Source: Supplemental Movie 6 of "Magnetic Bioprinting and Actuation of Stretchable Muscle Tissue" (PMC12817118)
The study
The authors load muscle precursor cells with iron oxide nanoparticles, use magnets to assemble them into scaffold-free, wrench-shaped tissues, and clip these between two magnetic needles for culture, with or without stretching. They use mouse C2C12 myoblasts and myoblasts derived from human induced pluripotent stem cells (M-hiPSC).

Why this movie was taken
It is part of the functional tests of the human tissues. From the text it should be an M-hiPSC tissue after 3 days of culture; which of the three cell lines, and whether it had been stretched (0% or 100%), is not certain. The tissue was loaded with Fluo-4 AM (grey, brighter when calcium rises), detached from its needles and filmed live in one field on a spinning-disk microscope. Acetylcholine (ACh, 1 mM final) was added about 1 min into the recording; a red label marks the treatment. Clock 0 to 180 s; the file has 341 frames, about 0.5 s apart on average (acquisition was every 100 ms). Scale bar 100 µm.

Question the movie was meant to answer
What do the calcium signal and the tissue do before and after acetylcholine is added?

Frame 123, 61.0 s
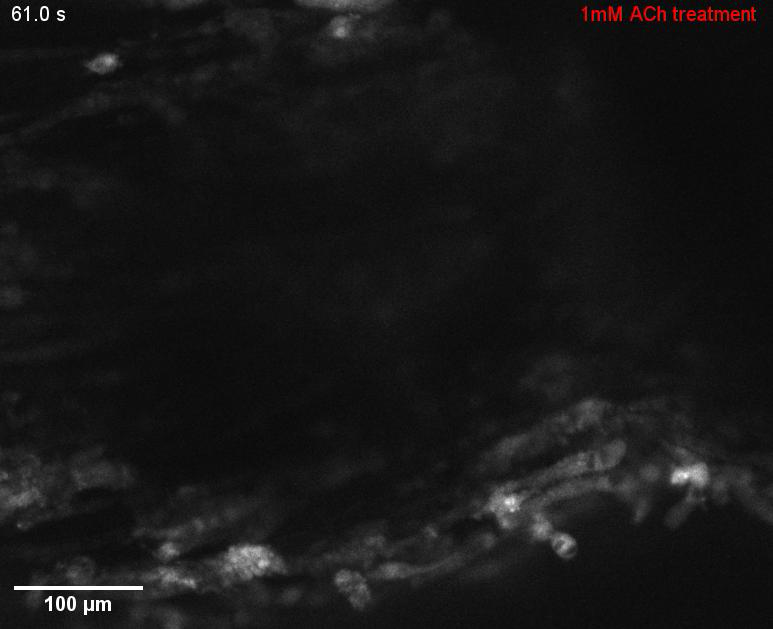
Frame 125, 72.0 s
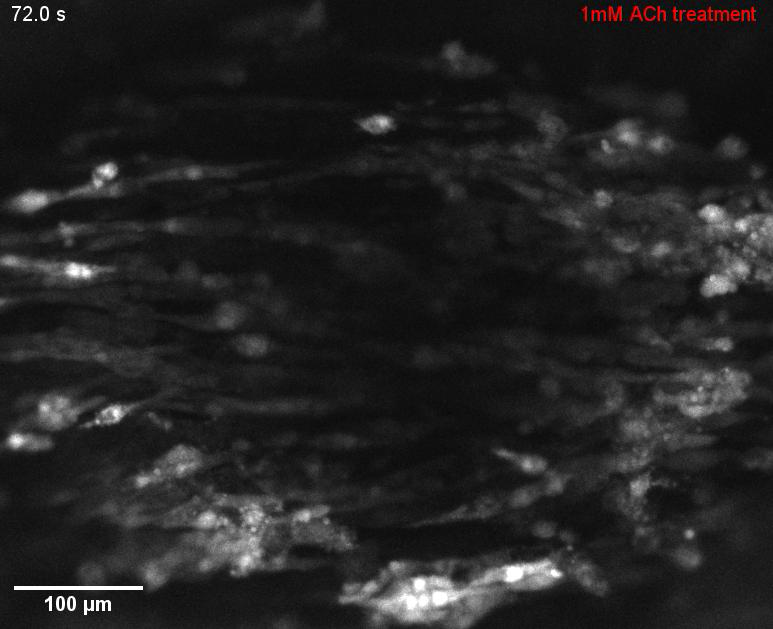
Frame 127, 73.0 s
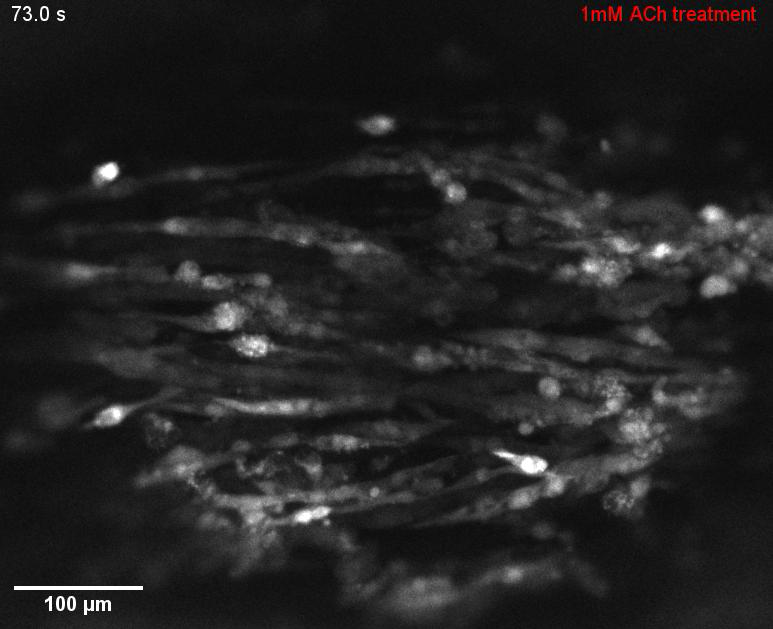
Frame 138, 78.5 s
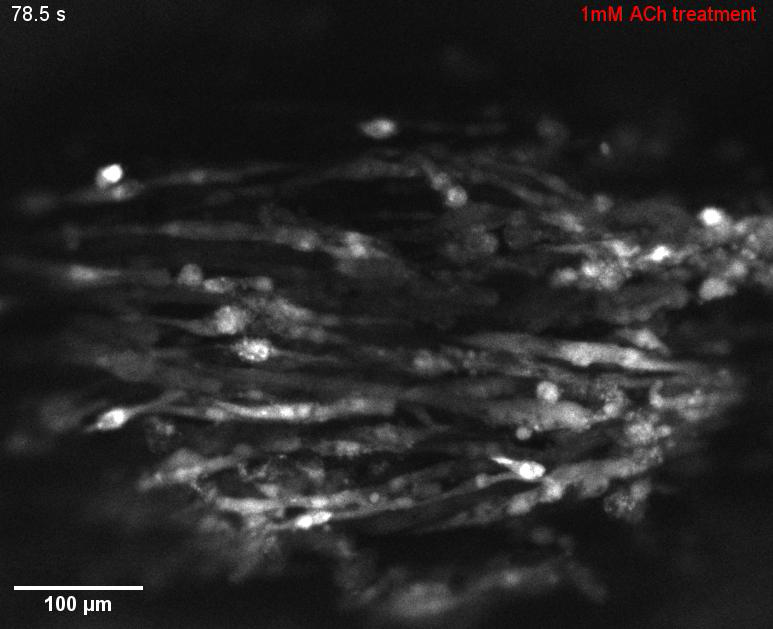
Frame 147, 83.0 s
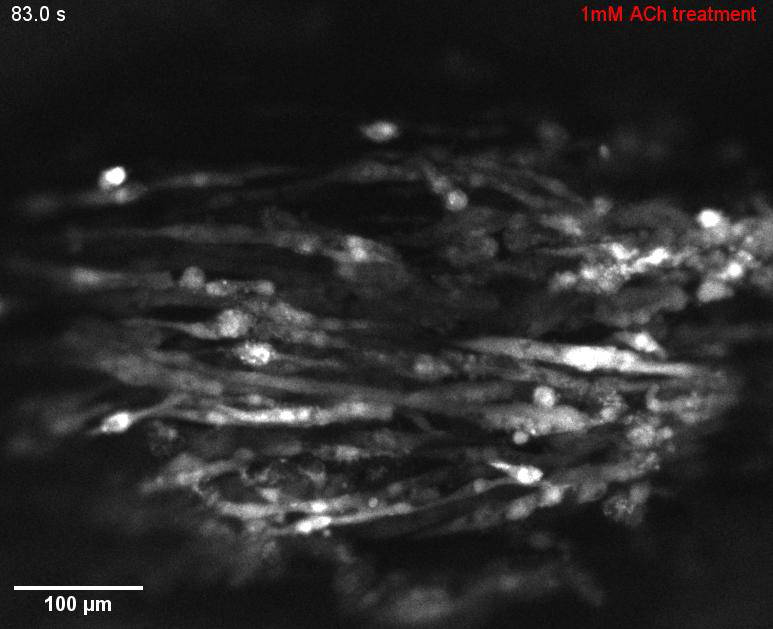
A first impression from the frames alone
The shared calcium rise could be a mechanical response to the fluid pulse instead of, or besides, an acetylcholine response. Seen: between 61.0 and 71.5 s the tissue is moved about 200 µm and turned about 10°, and at 73 s it is about 2% longer than before. The calcium rise follows within seconds, builds slowly, includes some rounded cells and lacks a twitch. Known: muscle precursors can admit calcium through stretch- and shear-sensitive channels, and disturbed cells can release ATP that raises calcium in neighbours. Inference: a slow, staggered rise fits mechanosensitive or purinergic signalling at least as easily as fast nicotinic transmission. The notes treat the displacement mainly as a source of elastic recoil and do not consider that it could cause the calcium rise.

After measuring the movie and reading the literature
Did the pipette push cause the calcium rise?
The calcium rise follows a large push of the muscle tissue when acetylcholine is added, and no plain-fluid control exists to separate the two, but in one other movie a tissue lit up after moving only a few micrometres, so a large push is not required.

The deciding test, adding the same volume without acetylcholine, is not in the paper's movies or in the text I read. So cause cannot be settled here.

What is seen. When acetylcholine was pipetted onto this detached human muscle tissue, the tissue left the field and came back about 209 µm away and turned by 10-11°. The clock skips 10.5 s, so the start of the calcium rise may be missing. From 73 s, 123 of 165 tracked spots brightened more than 1.3-fold, with half-rise at a median 81 s, against 12% of spots in a similar window before. Timing was locally ordered, and rounded objects took part. Three details fail. The 2% lengthening depends on focal plane. The lower side is earliest, not strongest. The absence of a twitch cannot be judged.

Was it the push? Two other movies bear on this, each a single tissue. In Movie 7, 51 of 52 rim segments had brightened by 64.5 s, when local edges had moved a few micrometres, not hundreds. A large displacement is therefore not required. But that tissue was not still: its core dimmed and its image changed from about 60 s, before the rise, and 13 segments crossed threshold during this change. A small fluid pulse remains possible as a trigger. In Movie 5, by the text a day 0 tissue, 13 of 98 spots eventually rose more than 1.5-fold, and none of the 13 had passed 1.3-fold about 3.5 s after the push ended. This argues against channels opened at once by the push. It does not argue against a released messenger such as ATP.

Published averages rise with culture time and stretching, and day 0 mouse tissue barely responds. This suits maturing acetylcholine responses, but mechanosensitive channels also increase as muscle cells differentiate.

Inference. A slow, staggered rise needs no mechanical cause, because uneven mixing and slow entry into a bundle would also produce it. I put about 65% on acetylcholine explaining most of the rise, 17% on ATP and 8% on direct mechanical gating, with the rest artefact or spontaneous activity. 'Instead of acetylcholine' is weakened; 'besides acetylcholine' is untested.

The authors report and plot the rise and say the drug was added without excessive movement, which this movie contradicts. The confound is known: a 2017 review warns that moving medium releases ATP and activates cultured cells. The supplementary figures were not available. The useful outcome is a request for a vehicle control, then cholinergic blockers and apyrase.

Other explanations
1. Direct stretch- or shear-gated calcium entry. FOR: real 209 µm push; Movie 7 also had a small pulse 1-3 s before its rise; stretch evokes Piezo1-dependent influx in myotubes (PMC8834081). AGAINST: 0 of 13 Movie 5 responders had risen about 3.5 s after the push ended; many Movie 6 cells start at 75-83 s, after lateral motion ended. Main cause about 8%.
2. ATP released by the push acting on purinergic receptors. FOR: delay, local spread, rounded cells, day 0 response; known for medium movement in many cell types (PMC5610203). AGAINST: the movie with the least displacement responds most steeply (n = 1, different tissue); day 0 C2C12 tissues given the same assay barely respond. Main cause about 17%; contributor about 30%. Untested.
3. Focus or plane artefact. FOR: several focus steps and drift. AGAINST: after 73 s registered spots brighten smoothly and at different times, up to 5-6-fold. It distorts baseline, amplitude and flank timing. Main cause about 5%.
4. Spontaneous activity. 12% of 168 spots pass 1.3-fold before ACh, 75% of 165 after. Main cause about 5%.

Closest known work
Nearest: PMC5610203 (opened), a 2017 review warning that routine medium movement releases ATP, activates purinoceptors and calls for re-interpretation of culture data. Same: the proposed confound. What is left as new: only that it may apply to this assay; no skeletal muscle test seen in the passages read.
PMC8834081 (opened): stretch evokes Piezo1-dependent calcium influx in mouse myotubes and Piezo1 rises with differentiation. Same mechanism; differs: controlled stretch, 2D, no ACh.
PMC5760720 (opened): hPSC muscle bundles give calcium transients to ACh (10 mM), growing with time in culture. Same: ACh response rising with maturation; differs: GCaMP6, vehicle control not seen in the passages read.
PMC7712960 (opened): iPSC myotubes carry bungarotoxin-labelled ACh receptors.
PMC9711862 (abstract only): PIEZO1-mediated spontaneous calcium influx in satellite cells.

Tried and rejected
155.5-157 s jump as a 'push without new ACh' control: rejected, focus step. After it 18% of 138 spots pass 1.3-fold against 12% before ACh; not interpretable while the plane settles.
My earlier statement that Movie 7 rises 'while still in place': withdrawn. The segment test shows micrometre-scale movement and dimming before the rise; edge position is also biased by brightness.
Rim-to-core delay in Movie 7 as proof of diffusion: rejected, both start at frames 126-128 and core light may be out-of-focus glow.
2% elongation: plane-dependent.
SIFT failed, not installed; ORB gives zero shift for 121→122 and 125→126 as it should.
Whole-field mean: mixes focus steps with calcium.

